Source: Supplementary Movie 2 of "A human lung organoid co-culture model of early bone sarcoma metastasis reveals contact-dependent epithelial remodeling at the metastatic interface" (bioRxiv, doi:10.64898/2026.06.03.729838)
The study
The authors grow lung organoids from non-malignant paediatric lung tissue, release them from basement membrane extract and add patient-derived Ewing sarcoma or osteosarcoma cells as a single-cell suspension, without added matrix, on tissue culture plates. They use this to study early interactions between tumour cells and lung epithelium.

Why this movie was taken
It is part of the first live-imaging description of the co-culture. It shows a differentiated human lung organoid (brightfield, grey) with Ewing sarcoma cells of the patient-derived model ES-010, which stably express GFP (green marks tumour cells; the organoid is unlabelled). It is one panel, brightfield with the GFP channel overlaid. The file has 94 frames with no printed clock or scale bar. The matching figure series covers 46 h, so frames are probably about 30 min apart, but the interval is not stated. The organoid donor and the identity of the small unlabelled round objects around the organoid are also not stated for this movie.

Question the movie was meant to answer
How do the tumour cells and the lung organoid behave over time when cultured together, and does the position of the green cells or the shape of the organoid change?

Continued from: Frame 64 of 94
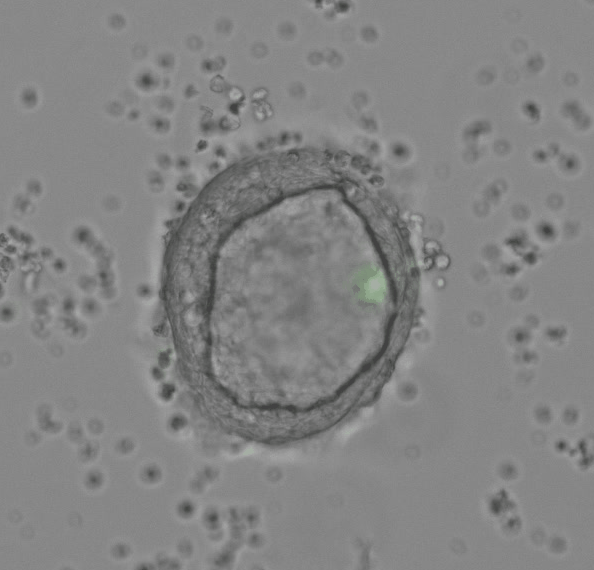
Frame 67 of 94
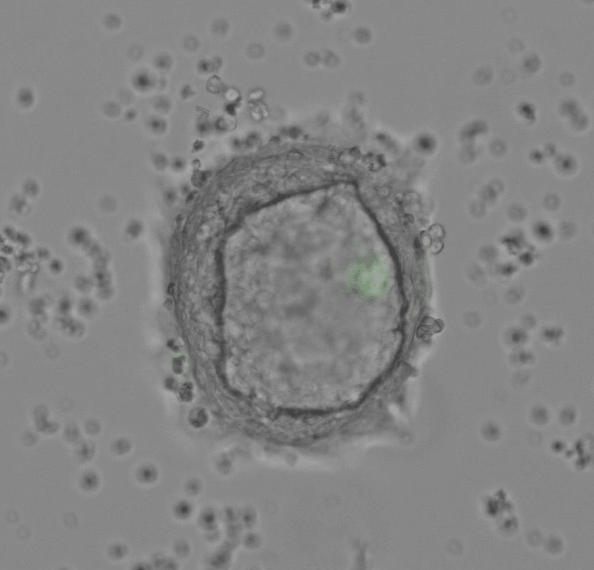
The GFP-positive tumour cell now separates from the luminal border as the lung organoid moves past it. The organoid shifts about 5% of its diameter relative to distant bodies, while the GFP core stays almost still, so the gap between core and border widens by roughly half a core width. This weakens my earlier idea of a cell attached to the inner wall. A cell loose in luminal fluid would fit, but so would one trapped beneath a rolling sac, where the underside hardly moves over the plate. The signal stays compact through frame 66, then dims and spreads at frame 67, probably from a change in depth or cell flattening. Luminal entry therefore remains unproven.

New bodies appear on the nearby outer wall, again suggesting rolling. Hazy skirts and pointed projections persist around the outer face, perhaps epithelial cells beginning to spread on the plate, or mucus. The lumen lengthens by about 5% without widening, and the wall stays continuous.

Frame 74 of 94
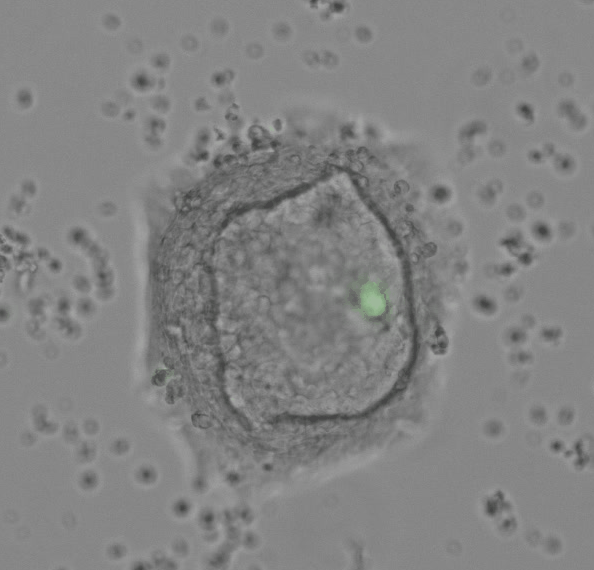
The lung organoid is widening and flattening, probably because its epithelium is starting to grip and spread on the plate. The lumen gains about 12% in width but only about 6% in length. Hazy outer skirts reach farther and become angular, most clearly after frame 69. Polygonal cell outlines sharpen across the lumen, as expected if the sac's floor or roof comes into focus. This favours spreading cells over mucus for the skirts, although swelling and tilting may contribute. Refractile bodies that sat apart at frame 69 lie nearer the wall from frame 71, so strands or cell protrusions may be drawing them in.

The tumour cell's GFP core stays nearly still until frame 71 as the border moves outward past it. It shifts inward by frame 73, then about a core width along the wall at frame 74, becoming compact and bright. Outer bodies share part of this movement, but the cell's changing outline suggests some crawling of its own. It could still lie in the lumen, below or above the sac; the wall shows no breach.

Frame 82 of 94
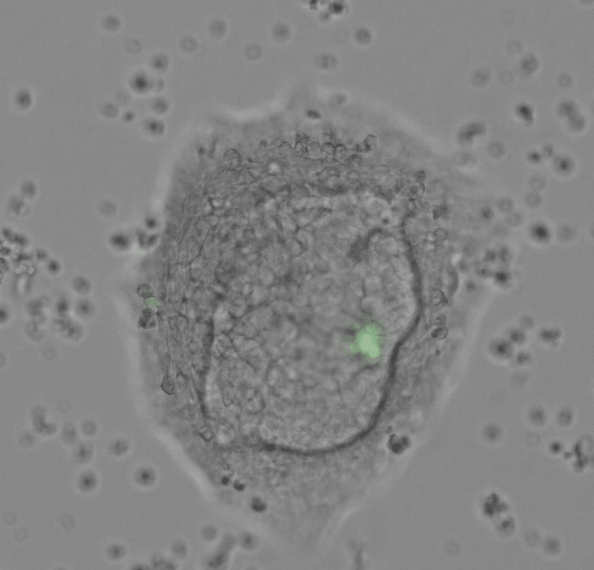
The lung epithelium is spreading over the plate while still turning as a unit. Thin outer skirts widen into broad sheets, some with pointed edges that extend and smooth over, and the organoid's footprint grows by roughly a sixth. Rows of loose bodies lying apart until about frame 78 are gathered at the margin by frame 81. The luminal corner, dark spot and weakly GFP-positive body opposite all turn roughly 25°. In gut epithelial colonies spreading freely on culture plastic, coordinated rotation also arises spontaneously (PMC9943890), so rotation alongside spreading favours collective crawling over passive rolling, although traction was not measured.

The lumen barely enlarges, and its border now bends inward beside the tumour cell, clearly from frame 79, while the dark spot becomes a curved fold joined to the wall. Uneven crawling forces or reduced luminal pressure could buckle the wall; the tumour cell pulling on it is also possible.

The GFP-positive cell turns about 30° in the same direction, about as far as the tissue, so it is now carried with the epithelium rather than left behind, as expected if it is attached to or embedded in it. It also changes from compact to lobed with short projections, suggesting active shape change. The border closes part of their gap, but a cell pressed to the floor or roof would co-rotate too, so luminal entry is still unproven.

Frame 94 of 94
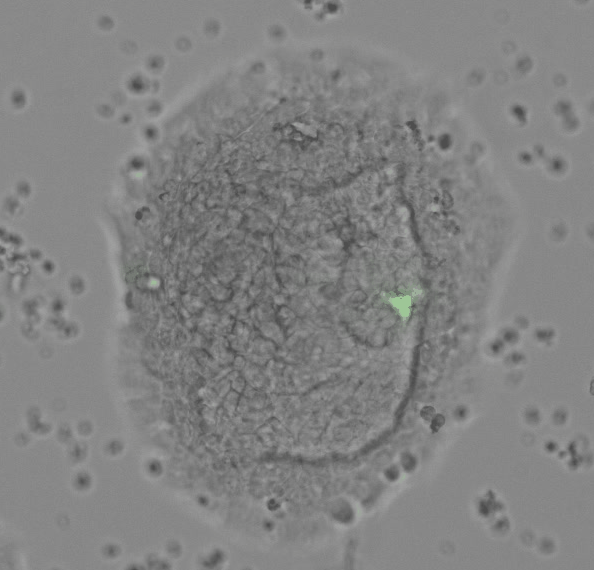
The lung epithelium is turning from an inflated sac into a flattened, adherent structure. Its thin outer sheets expand, enlarging the footprint by roughly another sixth, and their angular corners fill into a rounder outline. The luminal border away from the tumour cell fades by about frame 88, and polygonal cell outlines cover that side. The roof may be settling toward the floor as traction stretches the tissue or fluid is lost, though a focus change could contribute. Markers on opposite flanks no longer turn together, so adhesion has probably slowed whole-organoid rotation. The inward bend beside the tumour cell smooths by frame 88, so it was reversible rather than a lasting buckle.

The GFP-positive cell now moves on its own. It travels about two core widths, back along the remaining border and toward it, reversing its earlier course and moving well beyond the nearby luminal fold, which shifts much less. Its GFP also becomes smaller, brighter and sharper from frame 83, as if the cell has come nearer the focal plane, and it repeatedly changes between compact and angular. By frame 94 it is triangular, with a faint extension meeting the border. Movement relative to the tissue together with shape change is the best evidence for active crawling in this movie. The cell began outside and ends within the organoid's outline, but its depth, and so luminal entry, remain unproven.

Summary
A lung organoid is a sealed epithelial sac, so its shape depends on luminal fluid, cell tension and adhesion. Times assume 30 min per frame. From frames 1 to 26 (0–12.5 h) the sac inflates: its outer diameter grows about 40% and its lumen nearly doubles while the wall thins. Fluid entry is the likeliest main driver. A sphere-based estimate would also have wall volume grow by about four-fifths, which is fast for division, so flattening or a spreading outline probably inflates it. Inflation continues to about frame 32, luminal growth stalls until about frame 48 (15.5–23.5 h), and then the sac enlarges again. The organoid turns one way, turns back from about frame 38 (18.5 h), and shifts as a unit toward the unlabelled cluster, partly carrying it and the GFP-positive Ewing sarcoma cell. The gap nearly closes by frame 28 (13.5 h), and contact is probable by frames 37–45 (18–22 h). A thin veil at the epithelial edge, probably the first spreading, appears at frames 45–48 (22–23.5 h). Between frames 51 and 62 (25–30.5 h) the tumour cell's signal passes from the outer face to inside the luminal outline, dimming sharply at frame 52 and then recovering, with no visible breach. From frame 66 to 94 (32.5–46.5 h) the epithelium spreads to about 1.5 times its footprint and probably flattens. The tumour cell first turns with the tissue, then from about frame 83 (41 h) moves and changes shape on its own.

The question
The movie answers this partly. Both position and shape change clearly: the tumour cell is separate at frame 1, close at 26, beside the wall at 45, and within the organoid's outline at 62 and 94. The round sac enlarges, becomes angular and finally spreads. The path from outer face to wall to luminal side, with a transient loss of GFP, is what infiltration would look like. It does not prove entry into the epithelium or lumen, because one projection cannot separate these from a position above or below the tissue, and smaller GFP dips occurred while the cell was outside. Directed tumour-cell migration is unproven: about four-fifths of the approach up to frame 45 comes from the organoid swelling and shifting. Movement relative to the tissue late in the movie does suggest active crawling. Essentially one tumour cell was followed, without an organoid-only control, so nothing shows that it caused the shape change.

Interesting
1. The epithelium may overrun the tumour cell. Between frames 45 and 62 the GFP core has little net displacement relative to distant bodies, while the nearby wall advances about a fifth of the organoid's diameter and the unlabelled cluster stays outside. This could be engulfment or covering rather than invasion. The relative motion is fairly certain, its meaning is not. Confocal z-stacks with labelled epithelial membranes and plate-fixed markers would test it.

2. The organoid inflates before any visible tumour contact. Ion-driven fluid secretion through CFTR is plausible, since lumen size and swelling of airway organoids depend on it (PMC7349680; moderate confidence here), with growth a possible contributor. Organoid-only controls, CFTR inhibition and three-dimensional volume measurements would separate them.

3. Spreading probably begins before the tumour cell passes the wall. The first veil precedes the GFP shift by several frames and lies on the side away from the tracked tumour cell, so loss of matrix and contact with the plate may be enough (moderate confidence; earlier contact or secreted signals could still contribute). In other work, several kinds of epithelial cancer-cell spheres placed on plastic spread as sheets with no second cell type (PMC10690954), and gut epithelial colonies rotate while they expand (PMC9943890). Organoids alone on the same plates, non-adhesive plates, and integrin or myosin inhibition would test this.

